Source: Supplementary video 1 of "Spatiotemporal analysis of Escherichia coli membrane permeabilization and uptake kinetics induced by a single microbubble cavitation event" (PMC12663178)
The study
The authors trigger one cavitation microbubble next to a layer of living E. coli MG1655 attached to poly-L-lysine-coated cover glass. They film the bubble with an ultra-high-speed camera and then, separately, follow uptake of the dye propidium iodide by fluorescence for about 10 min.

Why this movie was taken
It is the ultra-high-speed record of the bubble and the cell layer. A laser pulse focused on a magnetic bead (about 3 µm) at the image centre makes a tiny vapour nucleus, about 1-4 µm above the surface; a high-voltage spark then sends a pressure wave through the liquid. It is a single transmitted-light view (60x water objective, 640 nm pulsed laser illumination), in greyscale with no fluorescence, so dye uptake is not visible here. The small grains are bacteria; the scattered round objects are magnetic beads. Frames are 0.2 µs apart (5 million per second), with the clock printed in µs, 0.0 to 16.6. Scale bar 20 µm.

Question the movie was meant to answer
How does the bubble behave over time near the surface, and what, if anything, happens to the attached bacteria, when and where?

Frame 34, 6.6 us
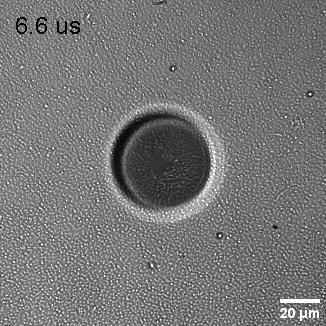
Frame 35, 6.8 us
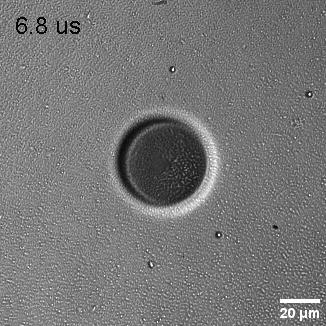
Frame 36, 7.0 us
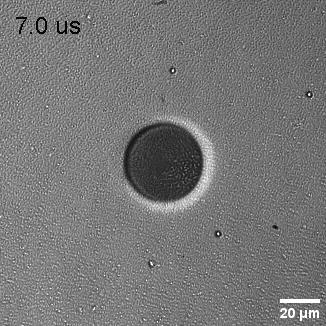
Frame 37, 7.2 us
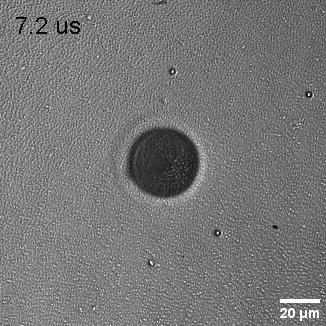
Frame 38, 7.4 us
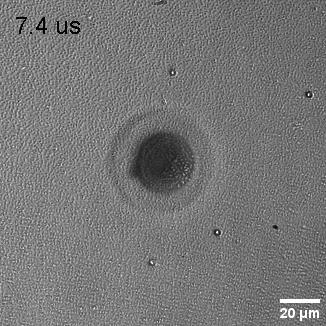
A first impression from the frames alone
The gap is exposed while a much wider outline is still closing, so cell loss may precede the end of the main collapse. Seen: at 6.0 us a wider bright double fringe surrounds the dark disc. A faint ring about 50 um across remains at 7.4-7.6 us while the disc is only about 31 um and dissolving. The cleared centre is already visible at 8.0 us, yet the ring is still about 44 um at 8.6 us and 33 um at 9.2 us, and is gone by about 9.4 us. Known: the Rayleigh time for a cavity of about 28-30 um radius at 1 atm is about 2.6-2.8 us, and somewhat longer near a wall. From the maximum at about 5.9 us this predicts closure near 8.7-9.3 us, which fits the ring better than the disc (about 1.8 us). Inference: the shrinking disc may be the bubble's foot near the glass, undercut by an inward film of liquid, while the main cavity closes later above it. Cells could then be stripped by convergent wall flow or an early jet rather than by terminal collapse, and the quick disc collapse would not need extra compression from the spark's wave. This revises my notes. Main difficulty: a large vapour cavity above the layer should darken the interior more than is seen.

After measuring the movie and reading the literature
Closing ring is a camera echo, not a cavity
The faint ring that seems to keep closing after the bubble has gone is a weak repeat of the bubble's own picture from ten frames (2 microseconds) earlier, so it gives no evidence of a second, later collapse or of cells being stripped before the collapse ends.

The question was whether bacteria are stripped from the glass while a larger vapour cavity is still closing above them. The hint was a faint ring that goes on shrinking after the dark disc has collapsed. Two limits come first: a side view or pressure record, which would settle it directly, does not exist here, and neither of the other two movies is high-speed footage.

The ring exists. Its dark line stays near 25 um radius from 7.4 to 8.2 us, then contracts to 20 um at 8.8 us and 17.5 um at 9.0 us; a dark patch fills the gap at 9.4 us and is gone one frame later. The disc is dissolving by 7.6 us, and the bare gap with three fragments shows at 7.8-8.0 us. The first reader saw correctly.

The explanation fails. The ring repeats the disc of ten frames, or 2.0 us, earlier, including its dark left crescent. For the ring alone lag 9 fits nearly as well, so I looked for independent events. The rebound bubble of frames 52-59 returns faintly in frames 62-68; a single gain explains 79.5% of the variance at lag 10, against 57% and 34% at lags 9 and 11. The three fragments of frames 40-42 return in frames 50-52, with lag 10 best in three of three windows. Thus 3 of 3 events on uncovered ground echo at lag 10. Two events hidden by the bubble were weak or inconclusive. Far from the bubble, the background correlates with itself at lags of 10, 20 and 30 frames, positively in 69 of 74 pairs at lag 10.

Some results do not fit neatly. In three fading rebound frames another lag does better. The ring fit breaks down in frames 46-48, where the ring shrinks out of the fitted zone. Echo strength is uneven, and the 9.4 us patch is stronger than average.

The echo is seen; its cause is not tested. Charge left behind in the Kirana's in-pixel memory is likely (inference), but no paper I opened describes it, and later processing is not excluded.

For the biology, the apparent slow Rayleigh collapse is inherited from the real one, shown again 2 us late. The ring gives no evidence for a second cavity or for cell loss preceding collapse. The ordinary reading remains: the gap is exposed as the disc vanishes, in line with the paper, whose Fig. 1A shows the ring without comment. The faint late bubble at 12.2-13.4 us should be disregarded likewise.

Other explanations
(a) Main cavity above the glass closing at about 9.4 us (first reader). For: the apparent collapse time suits a wall-retarded Rayleigh time. Against: that fit is inherited, since the ring repeats the real collapse 2 us late; the interior is mostly only about 2-6% dark before 9.4 us where the gas bubble dimmed it by more than half; it cannot explain the repeated fragments and rebound bubble or the background peaks at lags 10, 20 and 30. The decisive side-view or hydrophone test cannot be run here. About 0.02. (b) Defocus fringe of fragments or gap edge. Against: the ring shrinks while the gap edge stays put and goes on after the fragments vanish. About 0.01. (c) Travelling wave in the cell layer or glass. Against: it copies the disc's oblique-light crescent and radius history. About 0.01. (d) A genuine third bubble at frames 62-68, which would weaken one control. For: in fading frames 67-69 lag 10 is not the best. Against: near pixelwise copy in the same order at about 1/7 contrast, and the fragments echo as well. Under 0.02. (e) Echo from compression or temporal filtering of the released video rather than the sensor: not excluded; still an artefact.

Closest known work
PMC12663178 (opened): same movie; reports the bubble, collapse and cleared area, and shows the ring without discussing it. What this check adds is only that the ring is a ten-frame echo. PMC3673104 (opened by keyword): nearest opened paper on the hardware; a review of in-situ storage image sensors that cites the Kirana sensor (Crooks et al.) as reviving Kosonocky's SPS CCD storage. Same: sensor family. Differs: the passages returned describe no ten-frame echo. My recollection that each Kirana pixel stores 180 frames in rows of ten, which would give this lag, is from memory and unverified. PMC3274263 (search abstract only): in-pixel folded CCD storage; no echo report seen. PMC10565720 (search abstract only): ultra-high-speed imaging of cells beside microbubbles; not about echoes. A search for wall collapse with annular inflow gave nothing that matches this ring.

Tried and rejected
A free-centre step-edge circle search locked on to the gap rim for most frames and could not track the ring reliably. Raw two-dimensional correlations in the annulus were dominated by lag 1 because the texture is static, with a secondary hump near lags 9-10. A first fragment-echo test over the whole gap was inconclusive because static gap-edge differences dominated; repeated strictly inside the gap, with a late reference, it favours lag 10 in all three windows. An echo of the first small oscillation (frames 4-11) in frames 14-17 was inconclusive, covered by the growing bubble. An echo of the expansion inside the later dark disc was weak: lag 10 is nominally best (pixel R2 0.098, profile correlation 0.26) but profile correlations at lags 5, 9 and 14 are 0.22-0.23, so it does not count. Clipping the source did not improve the lag-10 ring regression, and subtracting 0.1 of the frame ten earlier removed part of the edge but over-corrected the interior. Texture contrast inside versus outside the ring is near 1 from 8.0 us, no sign of a cavity overhead.

